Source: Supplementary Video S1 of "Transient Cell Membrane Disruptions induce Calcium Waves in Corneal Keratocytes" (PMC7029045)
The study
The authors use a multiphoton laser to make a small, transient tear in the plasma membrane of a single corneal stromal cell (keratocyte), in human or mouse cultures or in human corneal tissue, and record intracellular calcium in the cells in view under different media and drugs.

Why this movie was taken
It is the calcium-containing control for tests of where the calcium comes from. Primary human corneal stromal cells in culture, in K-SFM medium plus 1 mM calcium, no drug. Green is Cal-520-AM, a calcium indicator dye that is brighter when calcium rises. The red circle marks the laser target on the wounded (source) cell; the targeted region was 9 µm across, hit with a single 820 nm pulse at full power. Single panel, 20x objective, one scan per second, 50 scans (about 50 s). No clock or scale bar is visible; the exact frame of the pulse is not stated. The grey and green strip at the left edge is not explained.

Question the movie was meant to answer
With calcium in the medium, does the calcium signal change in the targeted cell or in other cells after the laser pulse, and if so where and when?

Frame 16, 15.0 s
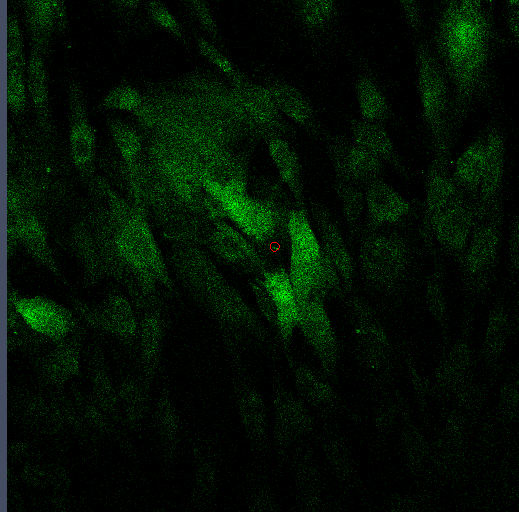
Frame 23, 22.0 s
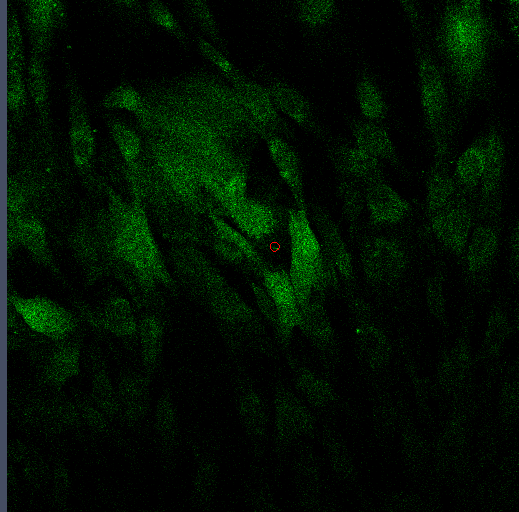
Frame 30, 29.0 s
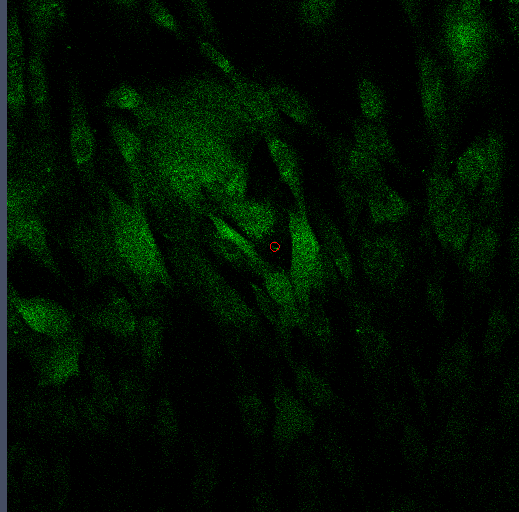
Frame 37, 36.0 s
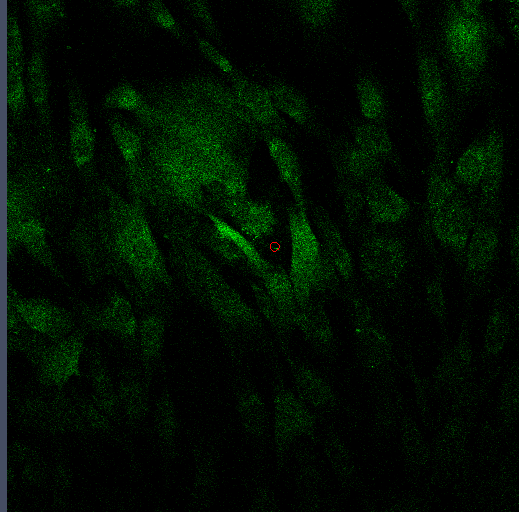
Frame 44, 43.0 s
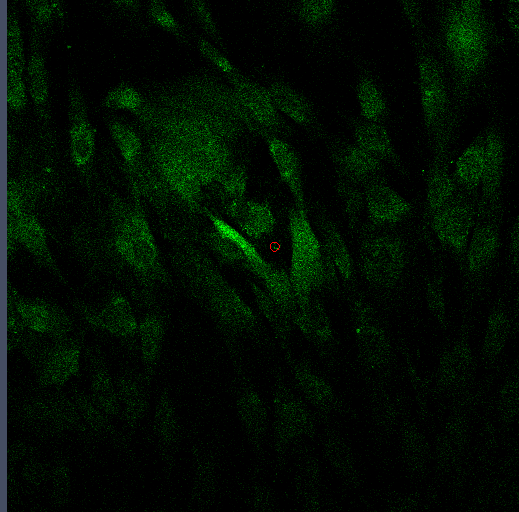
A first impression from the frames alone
A cell touching the wound site responds last and is still climbing at the end. Seen: this spindle brightens from about 15 s, first at its end farthest from the target, faster from 22-24 s, and still gains at 49 s while nearly all other responders decay. Established: store-operated entry can maintain calcium after store release when calcium is outside. Inference: a slow ramp lasting over 30 s suggests entry or impaired removal rather than one release; mild laser or source-cell injury to this neighbour is another possibility.

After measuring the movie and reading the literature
One thin neighbour brightens slowly, still rising
After one corneal cell is wounded by a laser, one thin strip beside it, probably a separate cell, brightens about fourfold over 40 seconds and is still rising, though slowing, when the movie ends.

No test of cause can be run on this material: there is no second dye, leak marker, channel blocker or longer recording. What follows is one strip in one movie.

When a human corneal stromal cell was wounded, it brightened at once; cells around it followed within seconds and mostly faded. A thin strip between the wounded body and a dim cell stayed almost flat for about ten seconds, then rose from 41 to 154 grey levels, peaking in the last frame. Of 12 responding regions traced, it alone was still at its peak; its rise took 31 s against 2-19 s in the others. A whole-field scan returned the same strip only.

Drift, saturation and background do not explain it. The upper part keeps its width and position while brightening about fivefold, and the adjoining area does not dim. The middle and lower parts are less steady, so a contribution from shape or depth remains possible.

The first description needs correcting. Two distant cells start as late. The strip lies roughly 12-15 µm from the target centre and does not touch it. It is already slowing, from about 4.4 to 0.9 levels per second. The upper two-thirds brighten together; only the tail nearer the target lags, beside a fading bright cell.

The likeliest reading is a separate neighbour at the slow end of a varied wound response, truncated at 50 s. In the paper's Fig. 1b, 4 of 5 neighbours climb until about 40-44 s and 3 of 5 begin only at about 15-20 s, but all turn down before the end. In five other movies there was no clear repeat near a wound; three held looser cases, one of them saturated and one nearly flat from 30 s.

Store-operated entry is compatible but untested. Both delayed neighbours in the movie without added calcium fell back to baseline, as entry would predict. Yet 9 of 11 other regions in this calcium-containing movie also fell back, and in MDCK cells such rises last longer without calcium. A slow leak after mild damage is a serious rival, weakened by the lag and by the far part leading.

The nearest known result is the source paper itself. Sustained signals near wounds are also known in corneal epithelium. What is left is one slower example. A longer recording with a leak dye, a calcium-insensitive dye and late calcium removal would settle its cause.

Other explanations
1. Sublethal damage to the spindle with a slow leak (about 15%). For: roughly 12-15 µm from the target; slow persistent rise, slowest of 12 regions. Against: no jump in frame 2; about 10 s lag; strongest in the part away from the target. No leak dye, so not excluded.
2. Thickness, shape or focus change as the source retracts (about 15%). For: source pulls back and a dark gap opens beside the strip; single optical plane; middle and low parts do shift or narrow. Against: steady upper width, 5-fold upper gain, adjoining dim area constant at 37.9 to 39.6.
3. Dye passing from source to spindle (under 5%). Against: source has fallen from 254 to 88 by 21 s while the spindle is fastest at 24-32 s; near end lags.
4. Drift, saturation, gain, bleaching, bleed from the source: excluded as the cause.
5. Strip is an edge of the dim cell, not a separate cell: unresolved. Its confinement for 30 s favours a separate cell, by inference, because free calcium would be expected to spread within one.

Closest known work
Nearest: PMC7029045 (source, opened). Fig. 1b already plots delayed, slow, prolonged neighbour rises in the same preparation. Left as new: only one strip whose rise is slower and has not turned down by 49 s.
PMC6481807 (opened, passages): corneal epithelium; sustained calcium events concentrated at a wound edge, over hours, purinergic and pannexin dependent. Different cell type, wound and time scale.
PMC11023258 (opened, passages): same laboratory's corneal epithelial study; waves often oscillate; passages read do not describe this pattern.
PMC7771078 (opened, passages): laser-killed cardiac cells; neighbouring myocytes slow and sustained, fibroblasts rapid and transient. Differs: the slow case here is stromal.
PMC5769656 (opened, passages): MDCK neighbours; ATP and stores; rises prolonged without external calcium.
PMC13738708 (opened, abstract only available): endothelium; distinct, carbenoxolone-sensitive first ring.
The keratocyte store-operated-entry search gave no direct match, which does not prove absence.

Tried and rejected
Drift, saturation and background: not the cause. Rise times for all 12 regions: spindle slowest, replacing my earlier untested statement about sigmoids, which were fitted to the spindle alone. Flank-corrected end-to-end timing: tail lag remains, no order in the upper two-thirds. Profile width and centre: no shape change in the upper part, inconclusive below. Dye transfer: poor timing. Claims of last onset and contact with the target: rejected. Five-movie search: S20 late patch rejected as remnant and S16 distant late spike rejected as a different event; S20's slow plateau neighbour and S16's saturated one kept as loose matches. The scan finds the visible spindle, so its negatives are informative, except where S16 is saturated.

